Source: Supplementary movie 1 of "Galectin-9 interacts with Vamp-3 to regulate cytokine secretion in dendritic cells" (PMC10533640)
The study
The authors use siRNA to deplete galectin-9, a sugar-binding protein, in human dendritic cells grown from blood monocytes, and test whether this affects how the cells handle and secrete cytokines.

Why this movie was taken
It is the control (called wild type; non-targeting siRNA) for comparison with a galectin-9-depleted cell. The cell expresses the cytokine TNFα fused to GFP (green) and to a streptavidin-binding peptide. A streptavidin hook holds this protein in the endoplasmic reticulum until biotin frees it. Cells had been treated with LPS, and GFP-positive cells were sorted before filming. Biotin was added immediately before imaging. There is one panel, filmed by widefield epifluorescence (63x objective), one image per minute for 1 h; the printed clock, read as h:min, runs from 00:01 to 01:00. No organelle is marked. The methods describe image registration and photobleaching correction. The scale bar is probably 10 µm, as in the matching figure.

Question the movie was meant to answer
After biotin is added, where is the TNFα-GFP signal in the cell, and do its distribution and brightness change over the hour?

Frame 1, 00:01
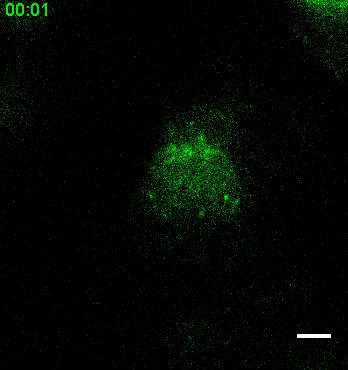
This dendritic cell, activated with LPS, is at the very start of a synchronised secretion experiment, and most of its TNFα-GFP is probably still in the endoplasmic reticulum (ER). TNFα is made as a membrane-spanning precursor. From other work, it leaves the ER in COPII carriers, passes through the Golgi and, in macrophages, recycling endosomes, and reaches the plasma membrane, where the protease TACE (ADAM17) cuts the cytokine free. Here the streptavidin hook has held the tagged TNFα back. Biotin, just added, competes for streptavidin and lets the stored pool go as one wave, so its route and rate can be followed. This control cell, with galectin-9 intact, sets the baseline.

At one minute the reporter is spread as a grainy haze through the cell body, as expected for an ER network blurred by widefield imaging. It is richer in a band of patches across one side of the body, with a few separate puncta near the opposite margin, and fainter in the extension beyond the band. The patches could be dense ER or cargo already in the Golgi region; the puncta could be ER exit sites, leaked cargo or autofluorescent lysosomes. Without organelle markers, this frame cannot decide. No bright surface rim is visible.

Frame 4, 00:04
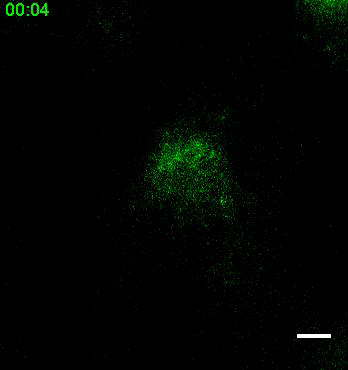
Release has probably begun, but TNFα-GFP has not visibly moved to a new compartment. Biotin displaces the hook within minutes of entering a cell, yet in HeLa cells cargo freed this way first gathers in the Golgi from about 10 minutes, and much later in some cells (PMC12708715). Here the haze still fills the cell body, and the separate patches have merged into a broader, softer arc on the same side. That could be the first cargo collecting near the Golgi, or the same dense ER seen at a different focus.

Of the puncta near the opposite margin, only one spot or small cluster remains clear, visible each minute at about the same place. It is therefore more likely a lasting structure, such as an ER exit site or lysosome, than a passing carrier. The cell is about 40% dimmer than at 00:01, but the neighbouring cell dims by a similar fraction, and both partly rebound at 00:03. This is therefore mostly a shared intensity change, not loss of TNFα-GFP, and secretion this early is unlikely. A faint veil that shifts each minute beyond the punctate margin is probably a thin protrusion of this or another cell. No surface rim is visible.

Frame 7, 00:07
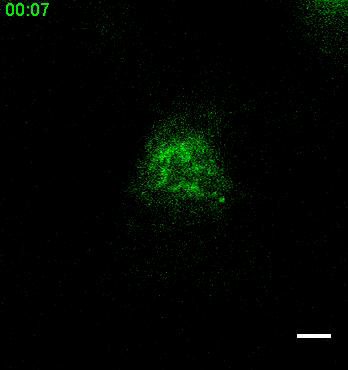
TNFα-GFP is beginning to gather from the diffuse pool into discrete compartments, which fits cargo leaving the ER as a wave. The arc first breaks into clumps while a new patch appears on the opposite side of the cell body. By 00:07 these have become thick, ribbon-like segments forming a broken ring around a dimmer centre, probably the nucleus. Freed cargo is probably concentrating at ER exit sites and in the ER-Golgi intermediate compartment, and may be entering a Golgi ribbon wrapped around the nucleus. Perinuclear ER coming into sharper focus could look similar, so whether the ring lasts will matter. Haze still surrounds the ribbons, so much of the TNFα probably remains in the ER.

The marginal spot splits in two, blurs, then returns as one bright spot nearby. That weakens my reading of a single fixed structure; exit sites, carriers or lysosomes remain possible. The cell surface shows no rim, so there is no sign yet of arrival at the plasma membrane.

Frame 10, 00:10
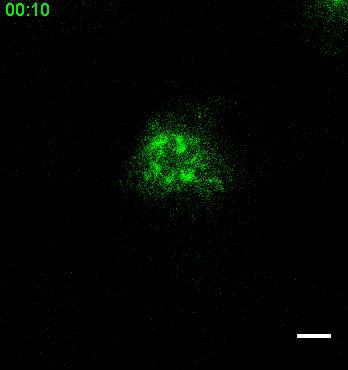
TNFα-GFP continues to concentrate in a few compartments around the dim centre, as expected if freed cargo is moving from the ER into the Golgi. The ring of ribbons persists each minute and condenses into about five or six thick clumps, which stand out more from the surrounding haze by 00:10. Its persistence favours real cargo gathering over a brief view of perinuclear ER, although better focus could add some contrast. The clumps are probably Golgi stacks filling around the nucleus, at a time that fits cargo release in other cells. Large ER-Golgi intermediate clusters remain possible, and without a nuclear marker the centre could instead be the centrosomal area.

Haze still fills the cell body, so part of the pool has probably not left the ER. The bright marginal spot gives way to a faint, scattered patch, so it may have moved, dispersed or left focus; that need not mean secretion. The cell surface still shows no rim.

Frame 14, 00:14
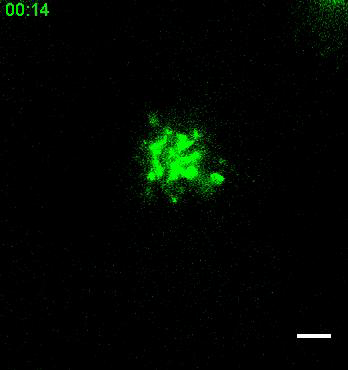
TNFα-GFP is now draining from the diffuse pool into compact compartments, and this concentration speeds up after 00:12. The clumps thicken and brighten in place while the surrounding haze retreats, as expected if the freed wave is leaving the ER and filling the Golgi. Concentrating existing cargo would raise local brightness without new synthesis, though sharper focus or intensity correction may add to the jump at 00:14, and near-saturation there may exaggerate how far clumps have merged.

By 00:14 cargo-rich structures cross much of the formerly dim centre, so my reading of it as the nucleus now looks weaker; a Golgi clustered around the centrosome, or lying over the nucleus, fits better.

The faint marginal patch condenses into a bright body a few micrometres wide, too large for one small carrier. Because it fills along with the clumps, it is probably a cargo-loaded outlying Golgi element or cluster of carriers, rather than an autofluorescent lysosome. Smaller spots appear at other margins, but no surface rim shows arrival at the plasma membrane.

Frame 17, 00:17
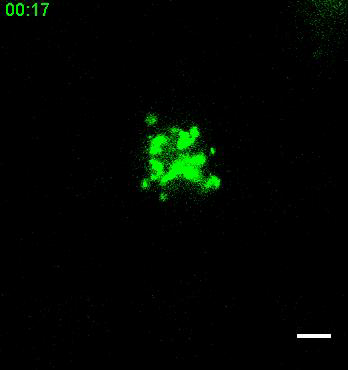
The freed TNFα-GFP wave now sits mostly in compact compartments, probably a filled Golgi. The haze around them dips, partly returns at 00:16, and is weakest at 00:17, so some of that change is probably focus, but overall it fits an ER that has given up much of its cargo. The central clumps fuse into one broad mass, while those on one flank stay as two separate pieces. Golgi elements may be joining or shifting, though near-saturation could hide gaps within the mass.

A dim gap reopens beside this mass, so I discounted the nucleus too readily at 00:14; a Golgi curving around or over it remains possible.

The large marginal body persists and lies slightly closer to the cell centre. Two small spots sharpen at 00:17 where faint haze lay before, which suggests local gathering at exit sites or intermediate compartments, or a focus change, more than carriers travelling out from the Golgi. Early post-Golgi carriers cannot be excluded. No surface rim has appeared.

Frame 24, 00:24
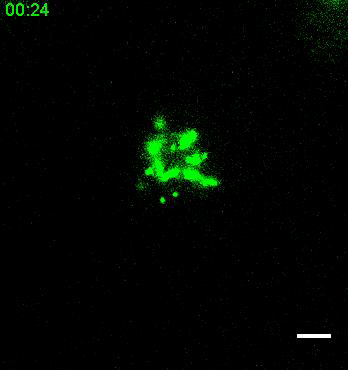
The compartments holding the TNFα-GFP wave, probably Golgi, are now rearranging more than filling. After 00:18 the broad central mass thins and separates into bars, so the fusion I described at 00:17 was probably partly overlap or near-saturation. The large marginal body joins one bar by 00:19, and pieces on the opposite flank link into a chain by 00:24. This supports an outlying Golgi element over a lysosome, though joining in projection does not prove membrane continuity.

The bright area shrinks modestly by 00:24 without the haze returning, so cargo is not visibly spreading back into the ER. Some may be leaving the Golgi, but compaction, focus or bleaching could do the same. At one margin, a single spot gives way by 00:22 to two compact spots that then barely move. They could be post-Golgi carriers, endosomes or peripheral exit sites; no track links them to the Golgi. The surface still shows no rim, so delivery there remains undetected.

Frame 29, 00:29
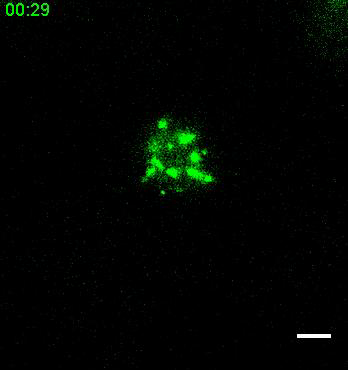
The compartments holding the TNFα-GFP wave, probably Golgi, now appear to be losing cargo, the first plausible sign of net exit. The chain of bars breaks by 00:26, most pieces shrink, and one large flank piece fades almost into haze by 00:29. The links I described at 00:24 were therefore probably temporary contacts or overlap. Haze fills the cell body again from 00:27, as expected if cargo leaves in carriers too small to resolve, or reaches surface membrane above and below the focal plane. Return to the ER is less likely but not excluded.

Focus contributes: a blurred body at one margin sharpens as the flank piece fades. Bleaching could also shrink the bright areas, and its correction could lift the haze.

Of the two compact marginal spots, one smears by 00:25 and is lost by 00:27, while the other dims but stays. Fusion, movement or defocus could explain the loss. With no continuous surface rim, secretion remains unproven.

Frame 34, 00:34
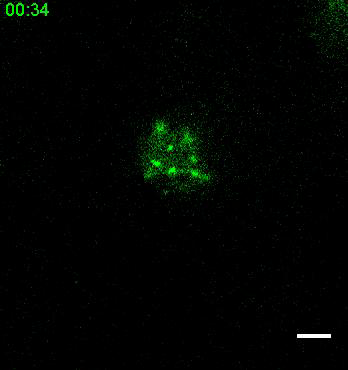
The compartments holding TNFα-GFP, probably Golgi, go on losing signal across most of the cell, but not all equally. Their bright areas shrink from 00:30, and the large flank piece collapses into a blur between 00:31 and 00:32. By 00:34 only small cores remain, mostly near their earlier positions, so these elements seem to empty in place rather than move away. One small central core keeps about the same brightness from 00:29 to 00:34, apart from a brief dip at 00:31.

That difference strengthens the case for net exit, because bleaching or a whole-cell intensity drop should dim every core alike. Focus still contributes: the central core sharpens while the flank piece blurs. A blurred neighbour keeps similar brightness, which also argues weakly against a global drop.

The haze persists without brightening to match, so simple return to the ER explains this poorly. Cargo may be leaving in unresolved carriers and spreading over the surface; if GFP sits on the lumenal side, as in standard constructs, TACE cleavage would then carry it into the medium.

The marginal spot flickers, clear at 00:33 but lost by 00:34. No surface rim appears, so secretion is likelier but still unproven.

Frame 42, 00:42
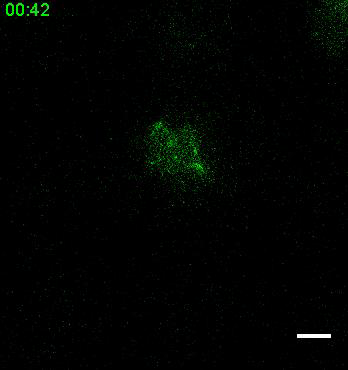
The cell has now nearly emptied the compartments that held the TNFα-GFP wave, probably Golgi, and they empty one by one rather than together. The two cores along one side lose about half their brightness between 00:34 and 00:36 and are mostly faded by 00:38. A core at the far corner and the small central one stay compact until about 00:40, then dim, the centre most sharply in the last minute. Two cores along one flank fade unevenly and are still faintly distinct at 00:42, when only weak patches remain. Because some cores stay sharp and bright while others vanish, neither whole-cell defocus nor even bleaching can explain the early losses, though focus may add to the centre's late drop.

The haze does not brighten to match, so the lost signal has not visibly built up elsewhere. Surface delivery followed by TACE shedding would fit, as would thin spreading over the surface; the neighbour's similar brightness again argues weakly against a global drop. The remaining haze could be unreleased ER cargo, small carriers, surface TNFα or autofluorescence. Faint streaks edge the flank at 00:42, but they lie at the sites of its two cores, so cargo remnants explain them better than membrane. No continuous rim forms, so secretion remains inferred.

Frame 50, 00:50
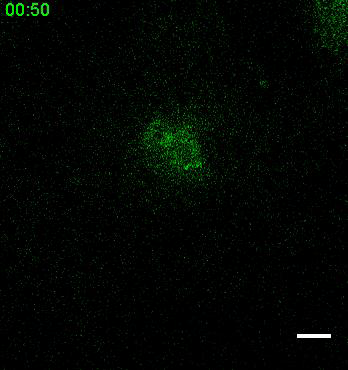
The cell has passed the fast phase of emptying: no large cargo-filled compartment re-forms, and what is left is a dim, nearly even pool with small remnants. Weak patches at one corner, in the centre and along the opposite flank are still distinct at 00:43, then largely blend into haze through 00:45-00:49. At 00:50 a central patch, a corner arc and a short beaded edge stand out again near their earlier sites. These are probably Golgi remnants holding the last TNFα-GFP; their contrast with the surrounding haze has not clearly risen, so they need not have refilled or returned to focus.

The cell brightens by about half at 00:50, but this is unlikely to be a second wave, because the neighbour and the empty background brighten too, which points to intensity correction or exposure.

A short bright arc, about 3 µm long, appears just outside the main cell body at 00:44, is still there as a smaller streak at 00:45, and is gone by 00:46. It could be a carrier in a thin protrusion or a fold of membrane carrying surface TNFα, but two frames cannot show secretion. The beaded edge could be surface TNFα, yet no continuous rim forms. Most of the wave has left these compartments; shedding remains the likely but unseen end point.

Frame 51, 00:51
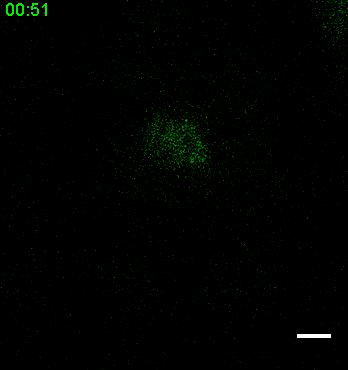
The cell shows no clear new transport step in this minute. It looks much dimmer, but the neighbouring cell and the empty background dim with it, so most of the drop is probably exposure or intensity correction rather than a burst of TNFα-GFP secretion. This supports reading the brightening at 00:50 as the same kind of fluctuation.

The distribution says more than the brightness. The central patch and corner arc blend into grainy haze, while the beaded edge softens into a weak patch at about the same place. That suggests a Golgi remnant or other compartment still holding a little cargo, slightly out of focus, and weakens my suggestion that the edge was surface TNFα. A final loss of cargo from the centre is possible, but the low signal cannot show it. The even residue could be unreleased ER cargo, small carriers, thinly spread surface protein or autofluorescence. No surface rim appears, so shedding remains inferred.

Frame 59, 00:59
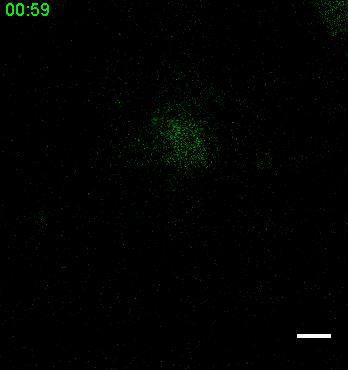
The cell has reached a plateau: no TNFα-GFP gathers into a new large compartment, and a dim, grainy pool persists through 00:59. Its brightness rises and dips from minute to minute, largely together with the neighbour, so these swings are not bursts of transport or secretion. Weak patches flicker in and out of the noise, but they return at the same few places: the old central site and points along one flank where cargo-filled cores stood earlier. A few Golgi remnants, or endosomes, therefore probably still hold some cargo. The corner site is now mostly lost in the haze, with only a faint patch at 00:59. The lower flank patch noted at 00:51 grows fainter after about 00:55, while a focus farther along the same flank persists.

Over the hour, the reporter went from diffuse, to compact by about 00:14-00:17, to largely lost by about 00:42. ER release, Golgi filling and then exit fit this order best. The plateau could be unreleased ER cargo, thinly spread surface TNFα or autofluorescence. With no surface rim, delivery and TACE shedding remain inferred, and bleaching may account for some of the loss.

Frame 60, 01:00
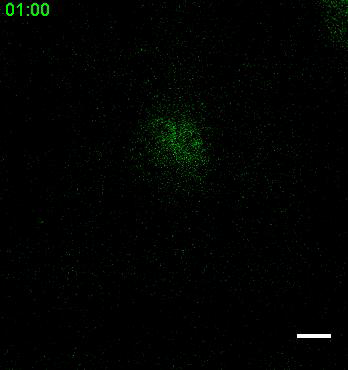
The cell ends the hour on the same plateau, with no new wave of TNFα-GFP and no new transport step. The residual haze looks slightly broader and brighter than at 00:59, but the neighbour also looks a little fuller, so a small focus or intensity change explains this better than cargo spreading outward. The corner patch blends into the haze, while a weak central streak remains and a small patch on one flank stands out a little more. These could be Golgi remnants or endosomes still holding some TNFα, but the differences are no larger than the earlier flicker.

The cell still shows no surface rim, which would fit TACE shedding TNFα about as fast as it arrives, though bleaching or thin surface spreading could also hide it. For the galectin-9 comparison, the useful baseline is therefore the timing: compact filling by about 00:14-00:17 and loss from these compartments largely complete by about 00:42, in this one cell.

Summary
This LPS-activated dendritic cell makes TNFα as a membrane-spanning precursor, which the streptavidin hook holds in the ER until biotin frees it. In other cells, such cargo passes through the Golgi to the plasma membrane, where TACE can shed the cytokine. Here TNFα-GFP began as a diffuse, ER-like pool with some denser patches (00:01). By 00:07-00:10 it was gathering into clumps around a dim centre, and by 00:14-00:17 it was concentrated in bright, compact structures, probably Golgi elements, while the haze declined. These structures rearranged until about 00:24, shrinking slowly from about 00:21 and then faster. They lost signal one by one, a small central core holding until about 00:40, and only weak patches remained by 00:42. A dim, grainy pool with faint remnants at old core sites persisted to 01:00. The order fits ER release, Golgi filling and exit. No surface rim appeared, so delivery and shedding are inferred; bleaching and focus changes may account for part of the loss.

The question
The movie answers this partly. It shows clearly that distribution changes: TNFα-GFP is diffuse at 00:01, clumped around a dim centre at 00:10, held in several bright, separate bodies at 00:29, and dim and mostly diffuse at 00:50 and 01:00. The brightly filled area rises steeply to 00:14, stays near its peak to about 00:20, falls to about half by 00:27 and to under a tenth by 00:34. Minute-to-minute swings, both early (00:01-00:04) and late, are shared with the neighbour, so they say little about transport. The movie does not identify the compartments, because none is marked, or show where the lost signal goes. Near-saturation and bleaching correction also prevent a firm measure of total TNFα-GFP. This is one cell.

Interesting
First, the cargo-filled compartments stay scattered as separate bodies (00:29) rather than forming one compact Golgi. This could be a dispersed Golgi in activated dendritic cells, or a mix of Golgi, intermediate compartments and endosomes. The scatter is clear; its identity is not. Co-imaging Golgi, ERGIC-53 and Rab11 markers in 3D, with and without LPS, would test it.

Second, these bodies lose signal at different times: one flank piece by about 00:29, another by 00:32, two along one side by about 00:36-00:38, and the central and corner cores only after 00:40. Even bleaching would not spare some cores, so they may be separate units with their own exit rates. I am moderately sure, since focus contributes. Fast volumetric tracking, plus photobleaching one body to see whether others refill it, would test this.

Third, the bodies empty without a surface rim. TACE may shed TNFα as fast as it arrives, but I hold this weakly, because bleaching or thin surface spreading could look the same. In the companion movie of a galectin-9-depleted cell, compact bodies are still bright at 00:46, so emptying by 00:42 is not inevitable in this kind of imaging, though illumination and expression may differ. Blocking TACE, staining surface TNFα on unpermeabilised cells and measuring TNFα in the medium over time would separate these, with a no-biotin control for bleaching.

